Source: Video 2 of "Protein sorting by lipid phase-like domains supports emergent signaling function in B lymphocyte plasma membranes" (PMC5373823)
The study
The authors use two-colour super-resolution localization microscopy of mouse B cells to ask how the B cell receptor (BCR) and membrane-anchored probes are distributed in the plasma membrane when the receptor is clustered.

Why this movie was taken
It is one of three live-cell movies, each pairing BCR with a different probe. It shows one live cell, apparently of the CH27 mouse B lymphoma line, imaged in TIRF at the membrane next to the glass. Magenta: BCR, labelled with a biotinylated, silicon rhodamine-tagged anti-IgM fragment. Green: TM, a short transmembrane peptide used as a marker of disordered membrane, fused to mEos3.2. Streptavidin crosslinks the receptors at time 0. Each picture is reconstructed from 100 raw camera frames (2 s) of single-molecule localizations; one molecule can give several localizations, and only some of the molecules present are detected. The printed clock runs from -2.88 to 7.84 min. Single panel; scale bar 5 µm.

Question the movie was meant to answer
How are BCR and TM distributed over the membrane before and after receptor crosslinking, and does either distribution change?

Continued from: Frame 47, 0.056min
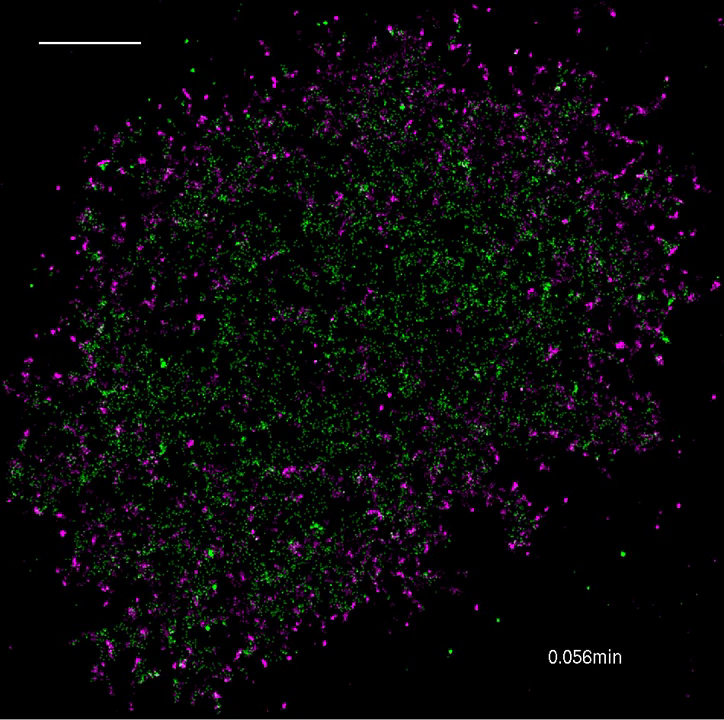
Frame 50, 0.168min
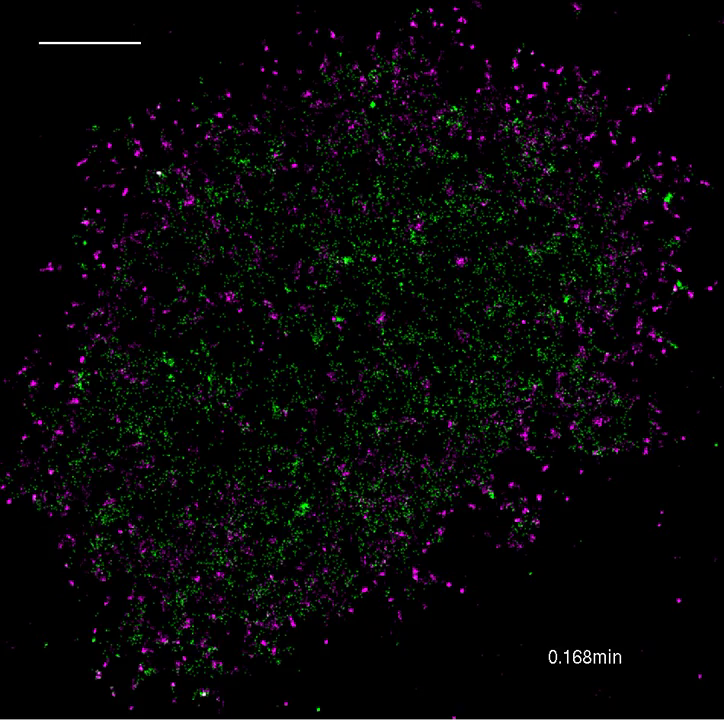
The B cell is now about 10 s past streptavidin's nominal arrival and is showing fewer BCR localizations, without cell-wide clustering. BCR signal falls by about a sixth in 7 s, far faster than its slow decline over the previous minutes. TM drops as well, and the field jumps by up to 0.3 µm, so poorer detection during fluid addition probably explains much of this. Receptors remain biased toward the margin and, allowing for the shifts, seldom reappear at the same place in the next reconstruction, so most still look mobile.

A few interior BCR spots do linger. One irregular patch roughly 1 µm across tightens into a compact spot over about 5 s while drifting less than 1 µm, and another stays within about 0.2 µm for some 2 s. The first streptavidin bridges could slow receptors this way, but single receptors can pause without crosslinking, so this is only a lead.

TM stays dispersed, neither leaving these spots nor consistently joining them. One TM clump on the opposite side of the interior can be followed within about 1.5 µm for nearly 7 s; the BCR beside it is lost by the end, so that association looks transient. The lower right loop and long upper extension persist, so the cell shows no clear edge response.

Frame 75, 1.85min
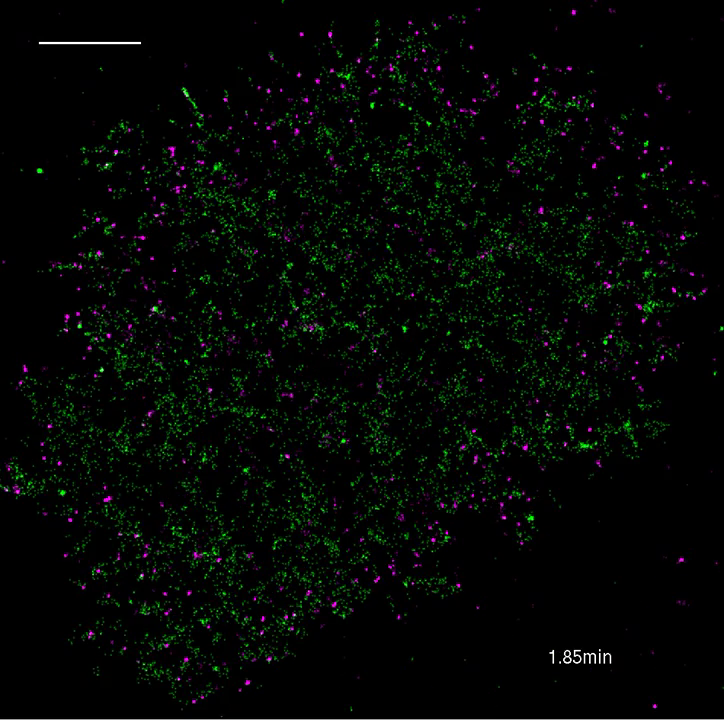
The B cell's BCR arrests, first at the margin. When recording resumes at 0.51 min, after a 20 s gap, TM detection has recovered, but the BCR haze is thin and the marginal receptors are now small puncta that stay put. Nearly 60% of marginal puncta reappear at the same spot in the next reconstruction, against about 20% at rest, and this reaches about 65% by 1.85 min. That is what streptavidin bridging should do: slowed receptors pile their repeated localizations in one place. In CH27 cells elsewhere, streptavidin likewise markedly reduces BCR diffusion soon after addition (PMC4467025). At the cell centre the rate stays near 20%, so BCR there still moves or turns over, perhaps because streptavidin reaches the tight gap under the cell late.

BCR signal falls abruptly around time 0 and then more slowly, too fast for bleaching alone. Saturated puncta hide stacked localizations, so receptor loss cannot be inferred.

TM does not follow: it remains finely dispersed and equally mobile, neither condensing nor leaving visible holes around BCR puncta. Its signal drops somewhat after about 1.7 min.

The footprint is kept. The lower right loop persists, a TM-lined protrusion projects from the upper left margin, and the long upper extension loses most of its BCR but is traced by TM, so the membrane has not retracted.

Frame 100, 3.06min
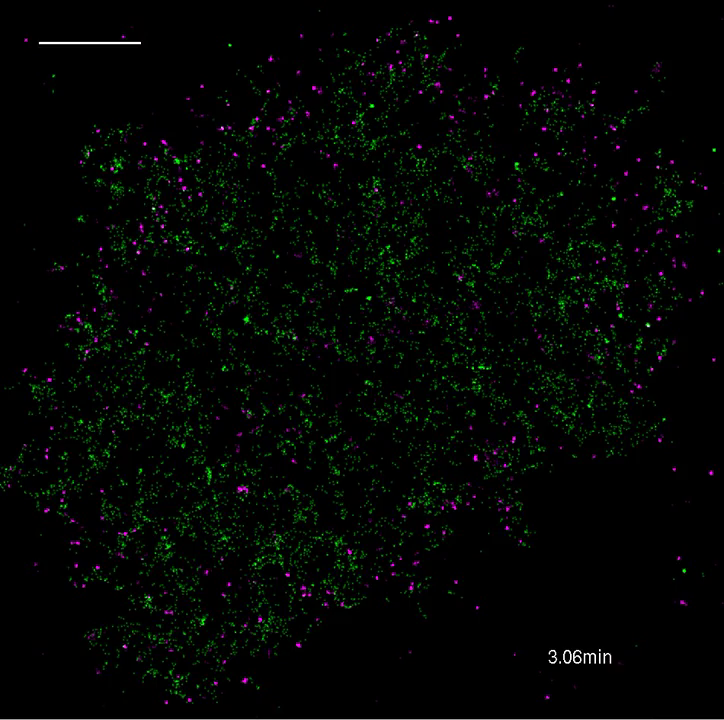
The B cell keeps its BCR arrested at the margin for another 1.2 min, so the change seen by 1.85 min is not flicker. About 60% of marginal puncta reappear at the same spot in the next reconstruction, and many are still there 20 s later, as expected for receptors held nearly still by streptavidin bridges. The puncta remain small and denser toward the margin, with no merging into large patches or gathering toward a central cap. At the cell centre sharp puncta are few and only about a fifth recur, while loose smears come and go, so some receptors there are probably still mobile, either unbridged or in small groups.

TM again fails to follow: it stays dispersed among the puncta, and its gaps shift between reconstructions. It looks somewhat sparser by 3.06 min, without matching BCR accumulation, probably from sampling. Near the right flank, BCR–TM overlaps recur at slightly different places, possibly on one pit or vesicle, but continuity is uncertain.

The TM-lined upper left protrusion fades within about 25 s, having retracted, left the TIRF field or simply gone undetected. TM continues to trace the long upper extension, which has therefore outlasted its BCR lining. The overall footprint is maintained.

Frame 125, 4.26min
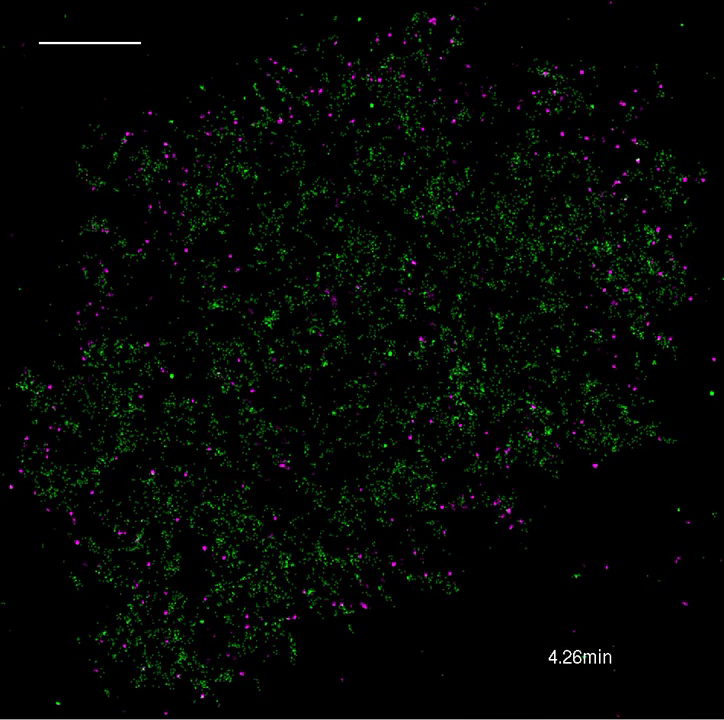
The B cell holds its BCR in the dispersed, punctate state through more than four minutes of crosslinking. The puncta stay small and denser toward the margin, without visibly growing, merging or moving toward a central cap. Streptavidin has probably bridged receptors into small, slow groups that are not being gathered by actin-driven transport at this membrane. Faint BCR smears recur in the interior, strengthening the view that some receptors there remain mobile, although interior membrane lying slightly farther from the glass could also dim and blur them.

TM stays dispersed. Gaps 2 to 3 µm across open in its interior pattern, but they are largely empty of BCR and do not hold their place, so they probably reflect local detachment from the glass or sparse sampling rather than ordered domains excluding TM.

On the upper left flank, TM becomes patchier by about 4.1 min and remains so while BCR specks persist, perhaps where membrane lifts slightly. The lower right lobe still carries BCR and the footprint broadly holds.

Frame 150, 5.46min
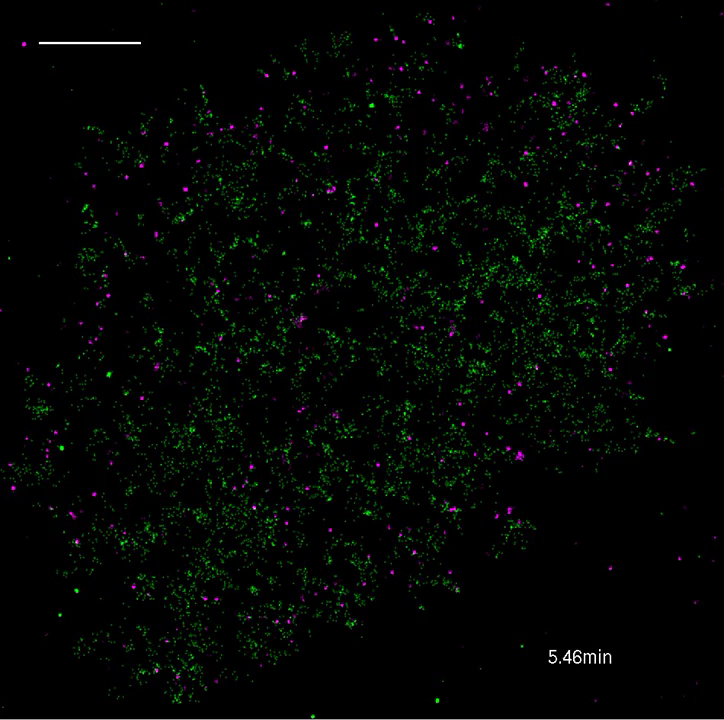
The B cell keeps its crosslinked BCR in small, dispersed puncta past five minutes, still denser toward the margin and with no growth into large patches or a central cap. This plateau suggests that streptavidin bridging had largely done its visible work at the margin earlier, although bleaching could hide slow growth.

The interior is less static. Looser BCR clumps, roughly 0.5 to 1 µm across, come and go there. One can be followed from about 4.7 to 4.9 min: a faint smear stays in nearly the same place for about 10 s, then becomes a tighter clump that drifts roughly 1 µm before it is lost. It is probably a small mobile group of receptors or a single receptor diffusing slowly and, as crosslinked BCR is internalised in other work, could also be an endosome near the glass. Similar patches appeared before crosslinking would have had much effect, so they do not demonstrate uptake.

TM neither builds up with these clumps nor leaves a consistent hole around them, and its gaps keep shifting. The upper left flank remains patchy in TM, and TM is now detected beside BCR in the lower right lobe, so both probes still share that membrane.

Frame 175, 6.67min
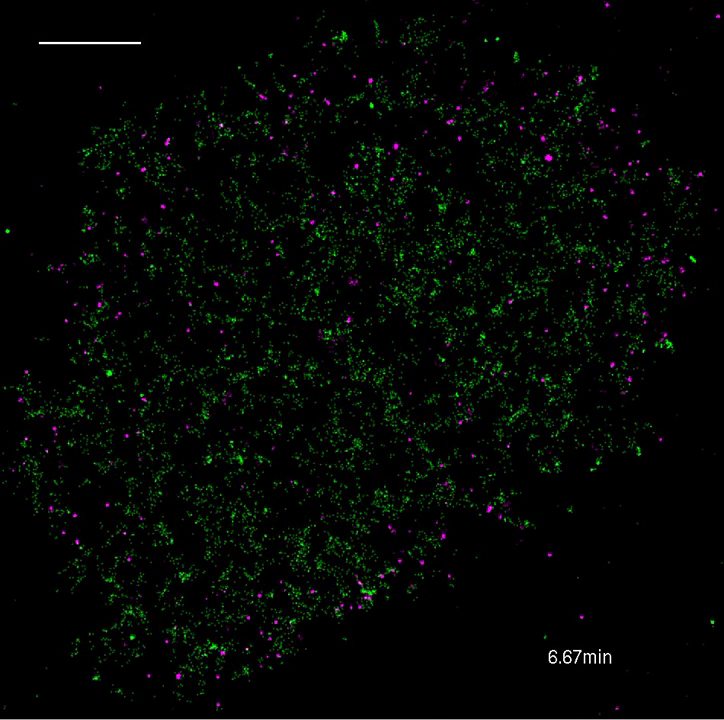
The B cell's remaining interior BCR now also begins to stay put. At the cell centre nearly half of the puncta reappear at the same spot in the next reconstruction, more than twice the share seen earlier in crosslinking, although there are only about a dozen per reconstruction. Bridging probably reaches these receptors late, or the mobile ones are less often detected. At the margin the puncta stay small and fixed, with no cap or large patches. A brighter BCR punctum near the upper right margin appears only at the end, so it is not yet evidence of growth.

TM still shows no visible sorting. In the interior, a loose BCR smear roughly 1 µm across has TM localizations within it, probably mobile receptors sharing membrane with TM, or a carrier near the glass. At the lower margin, BCR and a TM spot lie close together at about 6.5 min, and a TM clump with BCR around it is there some 9 s later. A fold or pit holding both is a likelier cause than recruitment to a receptor cluster.

TM again fills much of the upper left flank, so the patchiness noted there was reversible, through reattachment or sampling, not lasting TM loss. The lower right lobe still carries both probes, and the footprint broadly holds.

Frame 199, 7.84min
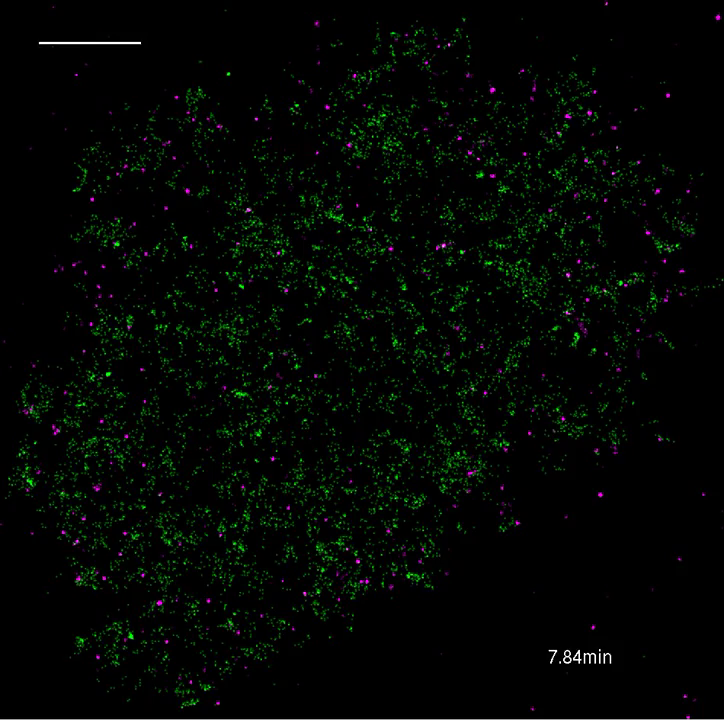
The B cell ends the movie nearly eight minutes after crosslinking with its BCR in small, dispersed puncta, densest toward the margin, and no cap. Most marginal puncta, and about half of the few at the centre, hold their place between reconstructions, so much of the visible BCR is now close to stationary. The brighter punctum near the upper right margin is not maintained, so it was not a growing cluster.

Some BCR still moves. At about 7.3 min it traces a streak roughly 1.7 µm long near the right flank, and at about 7.6 min a shorter streak lies in the interior; both are gone from nearby reconstructions. These are probably unbridged receptors, small mobile groups or BCR-carrying vesicles, so crosslinking has not immobilised every receptor.

TM remains dispersed, with no visible sorting. The lower-margin TM clump near BCR soon dissolves, but two TM spots on the left side recur within about 0.2 µm over this minute, without gathering BCR. They probably mark fixed structures or material stuck to the glass, not disordered domains.

Overall, BCR became punctate and largely immobile while TM showed no matching change. Around BCR puncta, TM density beyond about 0.15 µm stays within a few per cent of its local average, before and after crosslinking. Weak partitioning at shorter range remains possible and would need statistics over many localizations.

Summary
The B cell senses antigen through BCRs, and bridging them is known to favour phosphorylation by Lyn, perhaps by stabilising ordered membrane around clusters. TM reports disordered membrane. From -2.88 min until about time 0, BCR and TM are finely intermixed: BCR is relatively enriched toward the margin and on thin protrusions, and TM fills the interior. Specks turn over within seconds, and the edge keeps remodelling. Around time 0 (-0.15 to 0.17 min) TM detection dips and then the field jolts, probably from adding streptavidin, so BCR changes there are hard to read. By 0.51 min TM has recovered, but BCR has lost much of its diffuse haze and its marginal puncta have arrested: about 60% stay put between reconstructions, against 20% at rest. At the centre this share stays near 20% until about 4 min and reaches nearly half after 5.5 min. Streptavidin bridging probably slows receptors, so repeated localizations of each pile up. The state lasts to 7.84 min without large patches or a cap, although a few BCR streaks near 7.3 to 7.6 min show residual mobility. TM becomes sparser but stays dispersed and mobile, and the footprint holds near 800 µm².

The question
The movie answers this partly. Before crosslinking, both probes spread over the whole contact membrane, with BCR biased toward the margin. Afterward, BCR lies in small, separate, mostly stationary puncta, which shows slowed receptors and is consistent with small clusters. Saturated puncta and the fall in BCR signal prevent judging cluster size or receptor number. TM neither condenses nor slows with BCR. Its late gaps are mostly empty of BCR and shift, so they do not show exclusion from receptor clusters. From about 0.15 to 0.6 µm around BCR puncta, TM stays within a few per cent of its local average before and after. I therefore see no TM sorting at that scale, but weak depletion or enrichment closer in cannot be resolved in these pictures; it needs cross-correlation of localizations over many clusters and cells.

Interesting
1. BCR arrests at the margin within about half a minute, but much later at the cell centre. Streptavidin may enter the tight gap under the cell slowly, or marginal receptors may be held more easily by cortical actin; fewer detected mobile receptors could also contribute late on. The difference is clear, the cause uncertain. Test: follow labelled streptavidin under the cell, and track single BCRs by distance from the edge with actin perturbed.

2. The long upper extension is lined by BCR before crosslinking and mainly by TM afterward, along nearly the same course. The membrane therefore did not retract; BCR was lost from it, became fixed at few points or was detected less, while TM was detected there more often. Confidence is moderate, from one extension. Test: image an independent membrane marker and F-actin, with a no-streptavidin control.

3. A compact TM spot travels about 3 µm between -1.66 and -1.52 min, turning sharply on the way and without gathering BCR. Its speed fits a single TM molecule diffusing at roughly 0.2 µm²/s, so a vesicle is not needed, although it is not excluded. Confidence is moderate to low, since unrelated molecules can mimic a track. Test: track at the raw camera rate with endosome markers and microtubule disruption.

